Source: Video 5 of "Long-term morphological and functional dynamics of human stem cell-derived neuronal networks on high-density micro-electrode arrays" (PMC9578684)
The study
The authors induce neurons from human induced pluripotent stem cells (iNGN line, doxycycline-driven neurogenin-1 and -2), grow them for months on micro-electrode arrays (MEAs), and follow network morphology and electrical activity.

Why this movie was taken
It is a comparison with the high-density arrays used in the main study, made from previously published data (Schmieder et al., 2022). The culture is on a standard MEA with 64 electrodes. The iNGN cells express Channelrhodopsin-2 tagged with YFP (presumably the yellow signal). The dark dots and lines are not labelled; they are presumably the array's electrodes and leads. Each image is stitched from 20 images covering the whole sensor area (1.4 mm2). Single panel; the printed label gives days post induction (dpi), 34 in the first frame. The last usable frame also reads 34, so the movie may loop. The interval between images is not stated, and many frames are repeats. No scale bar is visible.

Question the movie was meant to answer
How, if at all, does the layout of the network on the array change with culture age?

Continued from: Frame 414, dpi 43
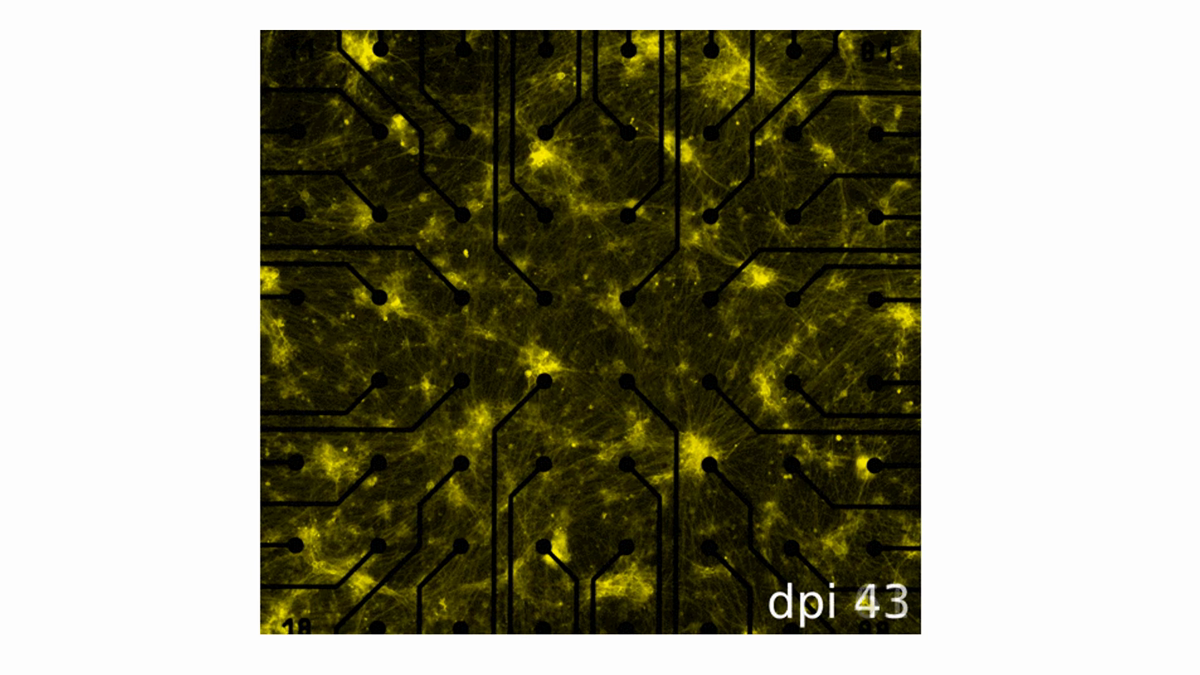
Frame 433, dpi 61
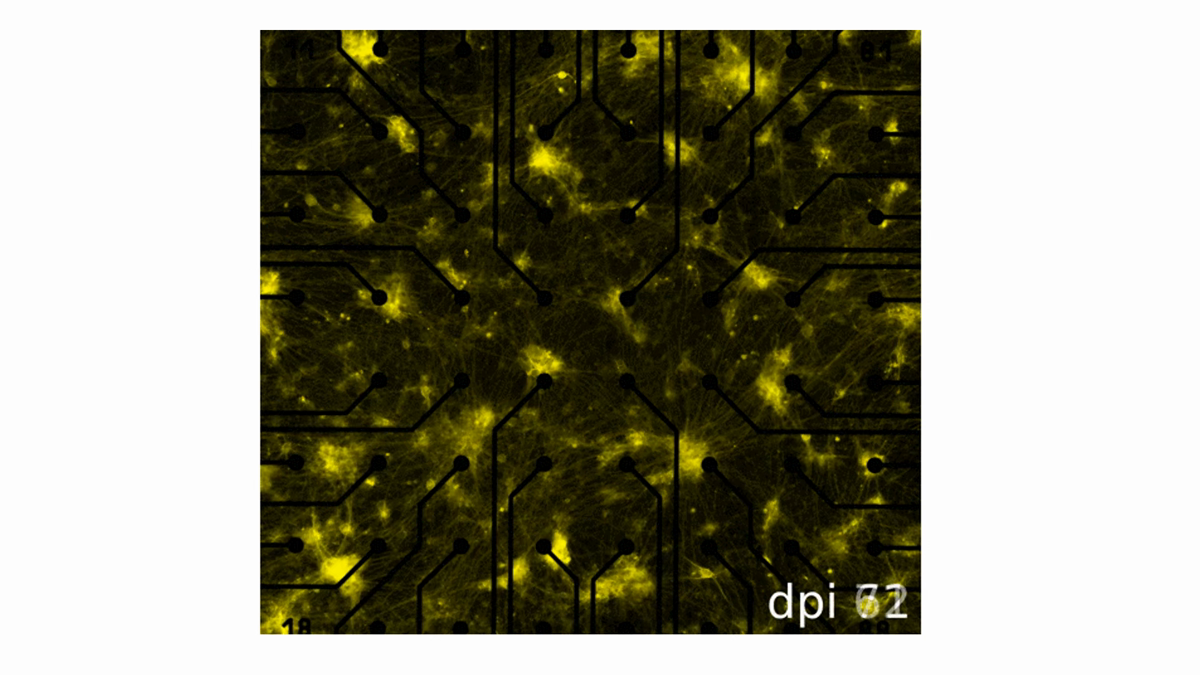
Between dpi 43 and 61 the neurons merge only with near neighbours, which probably reflects how far shared neurites can draw somata together. The two lower-left patches that become one lay about 150 µm apart, less than one electrode spacing. The loose patch above them, about 250 µm from the new cluster, instead keeps its place and its signal while the ground around it dims. It was evidently too far away, or too well anchored, to be drawn in.

Proximity alone is not enough: the second cluster beside the lower central electrode strengthens about 100 µm from the established one, yet they stay separate. Anchoring to the substrate or by other neurites may hold them apart.

At the left, a patch that flanked an electrode at dpi 43 is concentrated on its right side by dpi 61. Its somata may have gathered there, or most of the left-hand cells may have been lost; a faint remnant stays on the left. Even slight regrouping could therefore change which neurons that electrode samples.

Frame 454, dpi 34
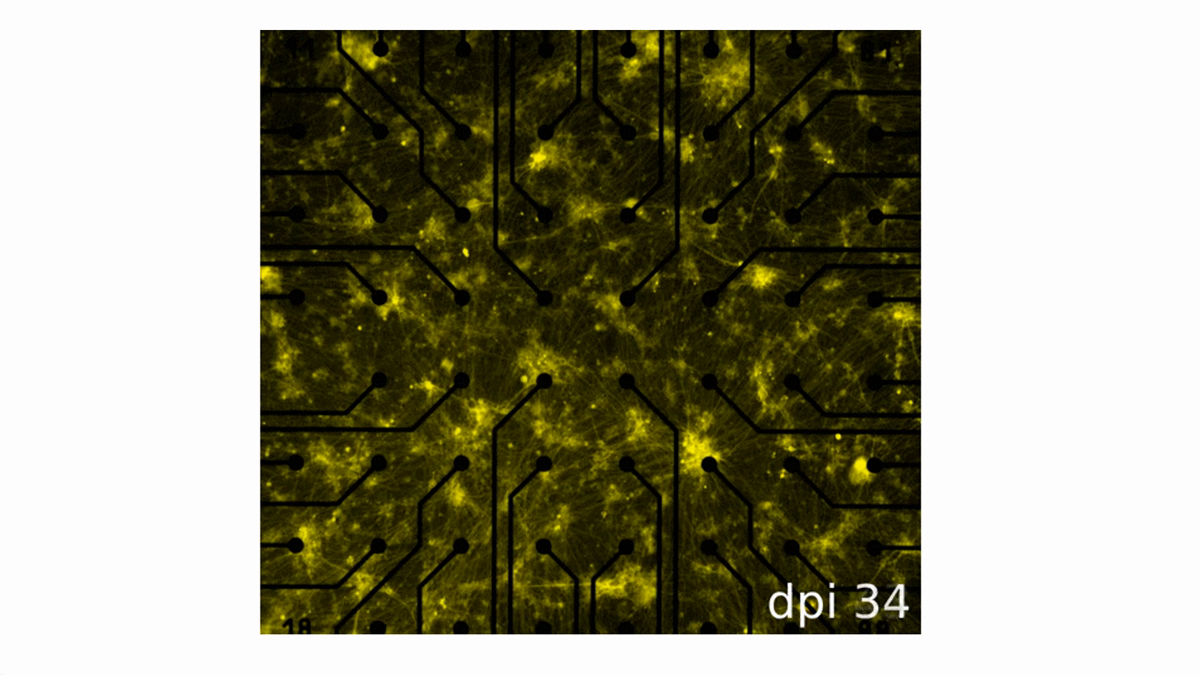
The neurons keep their regrouped layout from dpi 61 through 72 to 80, and the return to dpi 34 is again the loop. Tethering without fusion is clear at the arc's lower end. Straight processes run from it across the leads toward a small group beside the next electrode, and both remain in place to dpi 80. At dpi 34 this gap held scattered granular bodies. The processes have probably become stable bundles that link the groups without drawing them together, because each is also anchored elsewhere.

The spoked cluster's core is still dense at dpi 80, pressed between lead and electrode, and about as bright as at dpi 61 after a dip at dpi 72. That dip was therefore probably not the start of progressive cell loss or Channelrhodopsin-2–YFP silencing; a difference in focus, contrast or stacking fits better, since brightness between recordings is not calibrated. Small shifts in brightness elsewhere are equally hard to read as cells arriving or leaving.

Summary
These neurons should be postmitotic, and their astrocytes sit apart on a facing coverslip (PMC9008225), so the layout changes through movement, neurite remodelling and loss rather than division. Channelrhodopsin-2–YFP shows where their membranes accumulate. At dpi 34 many granular patches lie in a fine neurite mesh. By dpi 43 several patches have tightened, new clusters have appeared, and straight, aligned neurites are clearer. Between dpi 43 and 61 some neighbouring patches merge, most clearly at lower left, while others condense near where they were or fade. From dpi 61 to 72 the large clusters hold position, a few small ones gain signal, and a dense cluster appears at the left border, probably from outside the imaged area. The pattern then persists to dpi 80. The kymograph through the lower-left cluster shows the same course: weak signal, then a bright band that stays put. Its eight cycles are loops of one recording, not repeats.

Probably, cell–cell adhesion and neurite tension gather somata until substrate grip and opposing neurites balance the pull. The same study's tracked high-density culture shows somata converging into clusters, which supports movement here. Cell death and changing reporter expression may contribute, and forces were not measured.

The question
Yes: with age the network goes from many diffuse patches to fewer, denser clusters separated by sparser ground and still linked by neurites. With the ground level matched, distinguishable patches fall from roughly 90 at dpi 34 to 70 at dpi 61. Most change occurs between dpi 34 and 61, with as much in the first nine days as in the next eighteen (spatial correlation 0.86 each). Later steps change little (0.96 and 0.97). Many clusters keep their sites: the dpi 34 pattern still correlates at 0.65 with dpi 80, so the change is mostly local. Clusters form both beside and between electrodes.

The movie answers the layout question clearly for this culture, but only partly in general. It shows one array at five ages, cannot follow single cells, and has blended transitions. In the source study image contrast was adjusted, so darker ground is weak evidence of cell loss. It shows neither the cause nor the electrical consequences, and holds no high-density array for comparison.

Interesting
First, two lower-left patches about 150 µm apart, with a curved bridge at dpi 43, become one cluster near their midpoint by dpi 61. Shared neurites may have drawn both together. I am moderately confident of fusion, less so of traction. Sparse nuclear labelling with daily imaging, plus laser-cutting the bridge, would test this.

Second, some close clusters stay separate, including the pair about 100 µm apart beside the lower central electrode, and the arc remains elongated, as it was at dpi 34. Balanced anchoring may prevent merging. The persistence is clear; the mechanism is a guess. Cutting neurites on one side should release movement, while varying the coating would test substrate grip.

Third, the compact body at the right-hand electrode at dpi 34 shifts step by step toward the metal, is a crescent on its rim by dpi 61, and a ring with radiating processes by dpi 72. It may be an aggregate drawn onto the electrode, or a dying mass replaced by neighbours. The steady approach favours the first, but my confidence is low to moderate because metal hides most of it. Viability dyes, nuclear tracking and a transparent electrode would distinguish these, and paired recordings would show whether that electrode's spikes change.

